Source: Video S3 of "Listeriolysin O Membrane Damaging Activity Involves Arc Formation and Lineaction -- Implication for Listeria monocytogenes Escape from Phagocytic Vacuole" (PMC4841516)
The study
The authors use high-speed atomic force microscopy (HS-AFM) to film listeriolysin-O (LLO), a cholesterol-dependent toxin of Listeria monocytogenes, acting on artificial lipid bilayers, and test how membrane cholesterol and pH affect it. There are no cells; the purified protein is added to a DOPC/cholesterol bilayer on mica.

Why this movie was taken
It belongs to a set of close-up movies following the behaviour of LLO on the membrane surface. LLO is at 500 nM in 20 mM MES, pH 5.6, 100 mM NaCl, 1 mM EDTA, at room temperature. The lipid ratio is not stated for this movie (probably DOPC:cholesterol 4:1). There is no fluorescence: colour is surface height, with dark meaning low and bright meaning high; the full colour scale is 13 nm. Single panel, image size 150 nm, 1 s per image. No clock is printed, and about half of the file's 600 frames seem to be repeats, so elapsed time is uncertain. The green strip at the right edge is not explained.

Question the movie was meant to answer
How do the shape, size and arrangement of LLO on the membrane surface change over time, if at all?

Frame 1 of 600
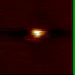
Listeriolysin-O is the toxin *Listeria* uses to break out of the acidifying phagosome, and here the purified protein meets only a supported DOPC/cholesterol bilayer at a phagosome-like pH of 5.6. From other work on cholesterol-dependent cytolysins, soluble monomers bind cholesterol through domain 4, stand upright and join side by side into arcs and rings. These prepores stand roughly 10-11 nm above the membrane; when domain 3 helices unfold into transmembrane β-hairpins, the complex sinks to about 7 nm and the lipid inside can be lost. For LLO, height is an imperfect guide: single oligomers can contain both tall and low stretches (PMC5381700), and the height drop is reported not to be directly linked to pore formation (cited in PMC5437283). Arcs can also form pores, with a free lipid edge closing the gap. The movie asks whether membrane-bound LLO keeps its shape, size and arrangement, or grows, rearranges or inserts.

At the start, one compact assembly sits on otherwise flat, apparently intact bilayer. It spans roughly 25 by 15–20 nm, smaller than a typical complete LLO ring (radius about 17 nm, PMC5381700), and has no resolved central lumen, so it is probably a small oligomer, short arc or cluster. Its top lies near the upper end of the 13 nm scale, which would fit prepore-like protein, though colour alone cannot settle its state. A faint, lower ledge beside it could be loosely held or mobile subunits. The low bands flanking it along the scan lines are probably line-levelling effects, not membrane defects.

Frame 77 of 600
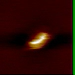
The LLO assembly changes from a compact cluster into a larger, arc-like oligomer in one step. For most of the interval it wavers in outline and leans into a slightly oblique, elongated shape. Around frames 46–50 it briefly swells to nearly twice its area, then returns to its former size, so an oligomer may have touched and left, although tip contact would look similar. The lasting change comes between frames 75 and 76: the outline area more than doubles and the complex reaches roughly 45 by 27 nm, with a tall, curved ridge about 35 nm long.

Adding monomers one by one should look more gradual, so a small oligomer probably docked onto it, or clustered subunits realigned side by side. Monomer-by-monomer growth is what was described for suilysin (PMC4381977), whereas LLO arcs have been seen to aggregate and fuse (PMC5381700). A tip or processing change remains possible, because the fine roughness of the bilayer image also halves in the same step, but it would not readily create a curved ridge.

The low ledge recurs throughout, so it is probably a persistent part of the complex rather than passing subunits. It now appears as a taller shelf below the ridge, possibly another arc or inserted protein. No lumen or lipid-free hole is resolved, so pore opening is unproven.

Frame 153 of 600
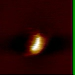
The LLO assembly compacts, turns and later lengthens again, with no net growth over the whole interval. Right after the arc appeared, one image shows it as two offset pieces, and within about three frames the outline shrinks from about 45 to 35 nm long. The ridge swings from a shallow slant to a steep one over the same frames and then stands nearly upright for a while. A freshly joined piece may have come off, or the arc may have turned on the still-fluid bilayer while it was being scanned and been stretched in the image. Jagged edges along the scan lines fit a protein that moves during the scan, though tip interaction could contribute.

Near frame 141 the oligomer becomes longer again, about 41 by 28 nm, and its area rises by roughly a quarter and stays there. Its ridge, now about 30 nm long, regains a clear bow. That could be a small addition of subunits, or the same arc settling so that the tip traces it fully; the bilayer background does not change at that moment.

The shelf now looks more like a rim around the ridge, weakening the second-arc reading. The ridge stays near the top of the height scale, which gives no sign of prepore-to-pore collapse, and no lumen appears.

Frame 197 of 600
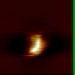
The LLO assembly keeps its arc shape and mostly settles, with no clear net growth and much less turning than before. Its ridge straightens briefly, then bows again, and does this more than once. It always returns to the same curvature and about the same length (25–30 nm), which suggests side-by-side contacts hold one oligomer together while it wobbles on the fluid bilayer. Single-line streaks off its edge last only one scan line, so they are probably tip contact or a mobile subunit being nudged, not binding.

The one possible change is at the upper end. In the later frames a lower, mid-height shelf widens on the concave side, giving the arc a slight hook. This could be loosely attached subunits, a tilted end of the arc or the start of a bend toward closure. It makes the even-rim reading less secure. The ridge stays tall, and no lumen or lipid-free gap appears, so insertion remains unsupported.

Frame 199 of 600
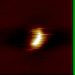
The LLO oligomer keeps its form while its image jumps by about 13 nm within a single file frame, retaining its elongated, steeply slanted shape. Its ridge stays about the same length, so the subunits evidently remain joined. The jump is probably a recentred scan rather than motion in the membrane: over the preceding frames the complex had drifted steadily by about 25 nm along one direction, and this single step runs the opposite way along the same axis and brings it back toward the middle of the field. Sliding of a raft anchored through cholesterol-bound domain 4 tips would still be possible on fluid lipid, because the bilayer offers no fixed landmark. The low flanking bands travel with the protein, as expected for levelling effects.

The ridge also straightens and looks slightly thicker, while the shelf at its upper concave side becomes narrower and ragged from one scan line to the next. That weakens the suggestion of a hook starting to close and fits a loosely held, wobbling end better. The ridge remains tall, with no collapse toward pore height and no lumen visible.

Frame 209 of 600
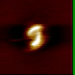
A second LLO oligomer abruptly joins the arc, a clear net gain of protein. The original arc keeps its 25–30 nm ridge, curvature and position until, from one file frame to the next (208 to 209), another curved ridge of similar length appears at its upper end and the outline area rises by about two thirds. The newcomer lies across the old arc's end with its concave side facing the old arc's concave side, so together they make an open hook about 50–55 nm long. Monomer-by-monomer growth should have shown intermediates, so a preformed arc probably diffused in and docked; LLO arcs have been seen to aggregate and fuse in other work (PMC5381700). Folding of the old arc is unlikely, because its ridge did not shorten.

Just beforehand, streaks recur on the arc's concave side and one crosses its upper end. Some may be a mobile oligomer caught for a single scan line, as highly mobile suilysin prepores appear as streaks (PMC4381977). However, streaks have favoured that same side of the assembly well before this event, so tip contact is at least as likely for most of them.

Both ridges stay tall, with a lower shelf inside the newcomer's curve. The notch between them resembles the levelling bands, so it does not show lipid loss or a pore.

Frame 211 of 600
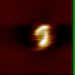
The two LLO arcs remain joined, so the docking outlasts the next scans. Their image jumps about 19 nm sideways in one file frame, then comes back by about 4 nm, with orientation and length of about 50 nm nearly unchanged. A jointly sliding oligomer would do this, but so would a scan offset, because the fluid bilayer offers no landmark.

The contact also looks more continuous. The ridge of the original arc now runs up one side and almost meets the newcomer, with both concave sides facing the shared interior, like an incomplete ring open on one side. End-to-end joining of arcs is probable, though closure is not shown.

Mid-height material still fills the interior, perhaps loosely held subunits or tip broadening. The ridges dim and partly recover, too briefly and unevenly to indicate prepore-to-pore collapse, and no lipid-free lumen appears. The brief streaks at the open side could be wobbling subunits or tip contact.

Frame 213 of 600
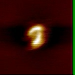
The two LLO arcs stay joined and settle into a more rounded hook, with no clear gain or loss of protein. The newcomer's ridge, previously almost straight and slanted, bows over the shared interior and keeps that bend even as the complex shifts about 13 nm sideways, mostly in the last file frame. The bend outlasts the shift, so the newcomer has probably adjusted against its partner, as a flexible end-to-end contact would allow, although scan distortion could contribute. The shift brings the complex back to within about 2 nm of where it sat before the earlier sideways jump, so out-and-back scan offset is more likely than the pair sliding away and returning by chance.

The corner between the arcs remains lower than both ridges, so a fully continuous subunit wall is not established. The interior looks slightly lower and better set off from the ridges, but it stays well above the bilayer and the far side is still open. That is neither ring closure nor a lipid-free lumen. Both ridges remain tall, and the free lower end is ragged between scan lines, probably because it wobbles.

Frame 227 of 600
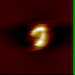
The two LLO arcs hold together as one hook, with no net gain or loss of protein, and the original arc now bends further around the shared interior. Its once straighter ridge bows outward, so the pair resembles a C about 50 nm long and open on one side. This form appears about halfway through, blurs for a moment as the interior turns ragged and taller, then returns. A flexible end-to-end joint would allow that bending, and the recovery suggests the contact survives the disturbance, which was probably wobble or tip contact.

The corner between the arcs forms a more continuous mid-height wall, strengthening the case for joining, though it stays below the ridge tops. The middle of the original arc also dims, perhaps by tilting; this is too partial to show insertion. Brief single-line streaks recur at the open side without leaving lasting protein there, so none shows docking. The interior looks better defined but stays above the bilayer, leaving closure and lipid loss unproven.

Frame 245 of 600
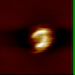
The two LLO arcs remain one open hook, with no lasting gain or loss of protein and no steady move toward ring closure. The newcomer keeps its smooth bend, and the opening between the free ends stays about 20 nm wide, varying by only a few nanometres. The complex creeps roughly 5 nm along the membrane, which could be sliding or stage drift.

The joint is the least settled part. A shallow notch soon reappears where the two ridges meet and persists in most views, so my earlier reading of a more continuous wall was too strong. The arcs are probably in contact, but perhaps imperfectly matched or still flexing.

The original arc is still tallest at its free end and lower along its middle, which makes a lasting tilt or height difference more plausible than a momentary dip. Partial insertion is possible but unproven, since the interior remains above the bilayer. Streaks from the free ends vanish without adding protein, probably tip contact or wobbling.

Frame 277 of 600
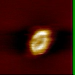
The open LLO hook becomes a ring-like oval, the clearest net gain of protein since the two arcs joined. The hook stays open and almost unchanged for most of the interval. Then, from one file frame to the next (275 to 276), a mid-height wall bridges the roughly 20 nm gap between its free ends, and the outline area rises by about a quarter. The two older arcs move only a few nanometres, so added subunits, probably a short preformed oligomer, explain the wall better than the hook bending shut.

Single-line streaks recur at this side beforehand. They could include a mobile oligomer sampling the gap, but they are no more frequent just before closure than earlier, and they favoured this side when only one arc was present, so tip contact or wobbling free ends explains most of them.

The oval is about 50 by 40 nm, within the broad size range of cholesterol-dependent cytolysin rings. The new wall is lower and ragged, and the old joint remains uneven, so a fully sealed ring is unproven. The original arc's tall free end is now lower and more even with its neighbours, perhaps steadied by contact, although line levelling across more protein could also lower it. The centre is lower than the walls but well above the bilayer, so neither insertion nor lipid loss is shown.

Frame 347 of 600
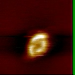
The ring-like LLO complex persists for the whole interval without lasting gain or loss of protein, so the third segment is a stable addition rather than a passing contact. Its once ragged wall sharpens into a curved ridge about as tall as the original arc, probably as its subunits settle and wobble less.

The pieces still fit imperfectly. A notch remains between the newcomer and the third segment, and by the end a shallow groove separates the third segment from the original arc. The segments may overlap or meet out of register, leaving a distorted, perhaps unsealed ring.

The complex creeps about 5–7 nm as a unit, by sliding or stage drift. Streaks outside the wall vanish without adding protein. The newcomer keeps its height, while the original arc, once almost as tall, declines gradually to roughly the third segment's level. LLO oligomers with tall and low stretches in one ring are known from other work (PMC5381700), so this could be tilting or partial insertion, but line levelling across two walls could also lower it. No stretch drops abruptly, as a piece of an LLO arc does within a few frames in the companion movie of the prepore-to-pore transition. The interior looks better defined, yet remains above the bilayer, so lipid loss is unproven.

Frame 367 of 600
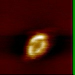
The LLO complex stays a ring-like oval of about 50 by 40 nm, with no lasting gain or loss of protein, so the three segments now behave as one long-lived assembly. It moves only a nanometre or so, with no sliding to be told apart from slow stage drift.

The seams have not healed. The notches beside the newcomer persist, while the groove between the third segment and the original arc fills and reopens from view to view. That makes my earlier separation of those two segments less certain: they probably touch but flex. The third segment's ridge bends and straightens slightly, within the same range of wobble.

The height pattern also holds, with the newcomer tallest and no wall collapsing. Its neighbours may be tilted or partly inserted, but the interior remains above the bilayer, leaving pore opening unproven. Brief streaks outside the wall again leave no added protein.

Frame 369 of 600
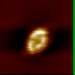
The ring-like LLO complex keeps all its protein while its image jumps by about 9 nm toward the newcomer's side. It barely moves at first, then covers the distance within one file frame. All three segments keep their order, curvature and roughly 50 by 40 nm outline, so their contacts hold despite the unhealed notches. The jump undoes the slow drift of the preceding frames along the same axis, as the jump of the single arc also did, so a recentred scan is more likely than the oval sliding on its cholesterol-bound domain 4 anchors, although the bilayer has no landmark to prove it.

The interior fills to mid-height, then reopens as a shallow low from the notch between newcomer and third segment to the centre, within its usual flicker. This probably reflects wobbling subunits or imperfect tip tracking. The newcomer remains tallest, and neither wall collapse nor a lipid-free lumen appears.

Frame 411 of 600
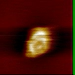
The ring-like LLO complex looks larger and more folded, but this may be a change in how the tip traces it rather than new protein. A mid-height ledge forms beyond the junction of the original arc and third segment, faint from about frame 384, then wider and persistent. Over the same frames the original arc's upper end appears to curve inward beneath the newcomer, a mid-height band fills the space there, and the central low shrinks toward the lower half. Loosely held subunits on the outside, with the original arc and third segment drawing into a smaller ring, would explain this. So would a second contact point on the tip, which would repeat the walls a short distance along the slow scan direction and so create the ledge and the band together.

Near frame 409 a similar shelf borders the newcomer's outer side and lasts about three views, amid disturbed scan lines, stretching the complex by roughly a tenth. A streak crosses the ledge's site well beforehand, but leaves nothing in the next views. The newcomer stays tallest, and the interior shows no lipid-free gap.

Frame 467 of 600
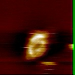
The LLO complex keeps the look of a tall arc beside a smaller loop, and new, mobile material appears nearby at the end. The original arc and third segment surround a reduced central low, while the newcomer's tall ridge stays outside it with a mid-height band between. This arrangement recurs throughout, so it is no single-scan distortion. It could be lasting repacking into a smaller loop, perhaps not sealed, or a blunted or doubled tip that keeps repeating the newcomer's ridge just inside the ring.

The shelf beyond the newcomer is lost within a few views, so it was probably tip contact or loosely held protein. The ledge outside the original arc–third segment junction persists. Since it appeared with the inner band, its persistence alone does not show added subunits.

In the last views, a patch spanning only a few scan lines appears beside the complex, with thin streaks beyond it, and another tall object enters at the field's edge. These are probably oligomers diffusing faster than the tip can outline them, although tip-carried debris is possible; neither has docked. The newcomer remains tallest, and the loop's centre stays above the bilayer, so insertion and lipid loss remain unproven.

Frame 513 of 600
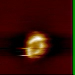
The LLO complex first keeps its tall arc beside a smaller loop, then switches in a single step to one wider ring. For most of the interval the original arc and third segment enclose an oval low that becomes especially clear, with the mid-height band separating it from the newcomer. Between frames 507 and 508 the outer ledge vanishes, the band beneath the newcomer drops, the outline shortens by about 12 nm and the walls look crisper, all at once. The wider ring then persists through the last views, with the original arc's upper end standing as a separate tall spot beneath the newcomer.

A ledge lost from one end and a band lost inside the ring, in the same image, point to a tip that shed a second contact point. The ledge therefore probably was not added protein, and part of the smaller loop was probably an image of the tip. Release of loosely held subunits together with repacking is the alternative.

The mobile patches leave without docking. All walls dim together in a few isolated images, but the newcomer regains full height each time, so tip tracking is likelier than prepore-to-pore collapse. The interior stays above the bilayer.

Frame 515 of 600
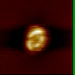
The ring-like LLO complex keeps all its protein through another abrupt shift, about 14 nm toward the newcomer's side within one file frame, and then stays put. The move reverses the slow drift of the preceding frames, as the earlier jumps did, and brings the complex close to the middle of the field, so a recentred scan is more likely than sliding through fluid lipid.

The wider ring survives the shift, while its walls remain flexible. The original arc's separate tall upper end first merges with its lower ridge, around a clear oval low, then partly stands apart again as the low becomes shallower and uneven. Some mid-height material returns beneath the newcomer, probably wobbling subunits or a scan disturbance.

The ledge outside the original arc–third segment junction has not returned and the outline stays short, which again argues against lasting protein there. The streaks vanish without adding protein. The newcomer stays tallest and the interior remains above the bilayer, giving no evidence of insertion or lipid loss.

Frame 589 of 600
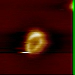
The three LLO segments share one ring-like oval with no lasting gain or loss of protein. A smaller loop beneath the newcomer shows again near frame 520, although the outline stays short and has no outer ledge, so the segments probably do flex a little on their own. The mid-height band there then fades, and the newcomer's tall ridge borders the same central low as the original arc and third segment in the later views. The deepest gap remains between the newcomer and the third segment, so a sealed ring is not shown.

The complex moves about 7 nm, and the separate tall object at the field's edge creeps the same way by a similar amount over their shared views, so this is mostly stage drift rather than sliding. That object is probably a slower oligomer and has not docked. Tall single-line streaks appear beside the third segment, probably tip contact or a mobile oligomer touching there, without adding a segment.

The walls dim together, recover and dim partly again, which fits tip tracking better than irreversible prepore-to-pore collapse. The low centre still sits above the bilayer, leaving insertion and lipid loss unproven.

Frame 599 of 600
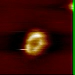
The three LLO segments end the movie as one ring-like oval, with no lasting gain or loss of protein. The central low stays bordered by all three in every view, which supports a settled shared interior. The deepest gap is still between the newcomer and the third segment, with shallower dips at the other two junctions, so the weakest contact is probably where those two ends meet.

Streaks keep returning to the third segment's outer flank, within a few nanometres of one another, and leave nothing behind. A mobile oligomer may be touching there repeatedly without finding a compatible end, but streaks have favoured this side of the complex at nearly every stage, before and after the ring filled in, so tip contact at a steep edge is more likely. The object at the field's edge has not docked.

The walls brighten again after dimming, as tip tracking would allow, and the centre remains above the bilayer. The movie therefore shows growth by joining of arcs and some flexible repacking, without demonstrating insertion or lipid loss.

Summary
Listeriolysin-O monomers bind membrane cholesterol and, as known from other work, join side by side into arcs and rings that may then insert as pores. Here one oligomer grew stepwise on a cholesterol-containing bilayer without clear insertion. No two consecutive frames are identical, so at 1 s per image the movie probably spans about 10 min; no clock confirms this, and I give file frames.

A compact assembly became arc-like between frames 75 and 76, through docking or rearrangement, then contracted, turned, and lengthened again near 141. Between 208 and 209 a second arc joined its end, making an open hook. Between 275 and 276 a third segment, probably another short oligomer, bridged the opening to give an oval of about 50 by 40 nm. From about 384 to 507 the complex looked like a smaller loop beside the tall arc, with an outer ledge; at 508 both features vanished together and one wider ring remained to the end. A doubled tip explains much of that episode. Most sudden shifts (199, 369, 514) reversed a slow drift, so they were probably recentred scans. No lipid-free lumen was resolved.

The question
The movie answers partly: shape, size and arrangement all change for this one complex. It grows from roughly 25 by 15–20 nm (frame 1) to an arc about 45 by 27 nm (77), a hook 50–55 nm long (209) and a ring-like oval of about 50 by 40 nm (276). Each gain comes from one image to the next, with long intervals of little net gain. The joined segments flex, but how far they truly repacked after 384 is uncertain because of tip effects, and a single complex cannot show how general this is. Ring sealing, insertion and pore opening are not established.

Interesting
First, the large gains looked like docking of preformed arcs, not monomer addition (208–209, then 275–276). Suilysin is reported to grow one molecule at a time (PMC4381977), whereas LLO arcs have been seen to fuse (PMC5381700). Arc joining could make rings irregular. I am fairly confident for the second arc, less so for the third segment; the first jump (75–76) coincides with a drop in image roughness. Differently labelled preformed oligomers could be mixed, and gentler scanning could exclude tip-driven joining.

Second, the joints never became even: a gap between the newcomer and the third segment persisted from 276 to the end. End contacts between arcs may be looser than those within arcs. Confidence is moderate, because the smaller-loop episode was probably shaped by the tip. Repeated imaging with fresh tips, and disulphide-trapped contacts, could test this.

Third, the newcomer kept its height while the original arc, nearly as tall at first, gradually declined after the oval formed (276 onward). One complex might contain prepore and partly inserted stretches, as reported for LLO (PMC5381700). In the companion prepore-to-pore movie one stretch of an arc drops within a few frames, and no such drop occurs here. Confidence is low, because tip tracking and levelling affect height. Calibrated height profiles beside a prepore-locked mutant, plus leakage assays, would help.

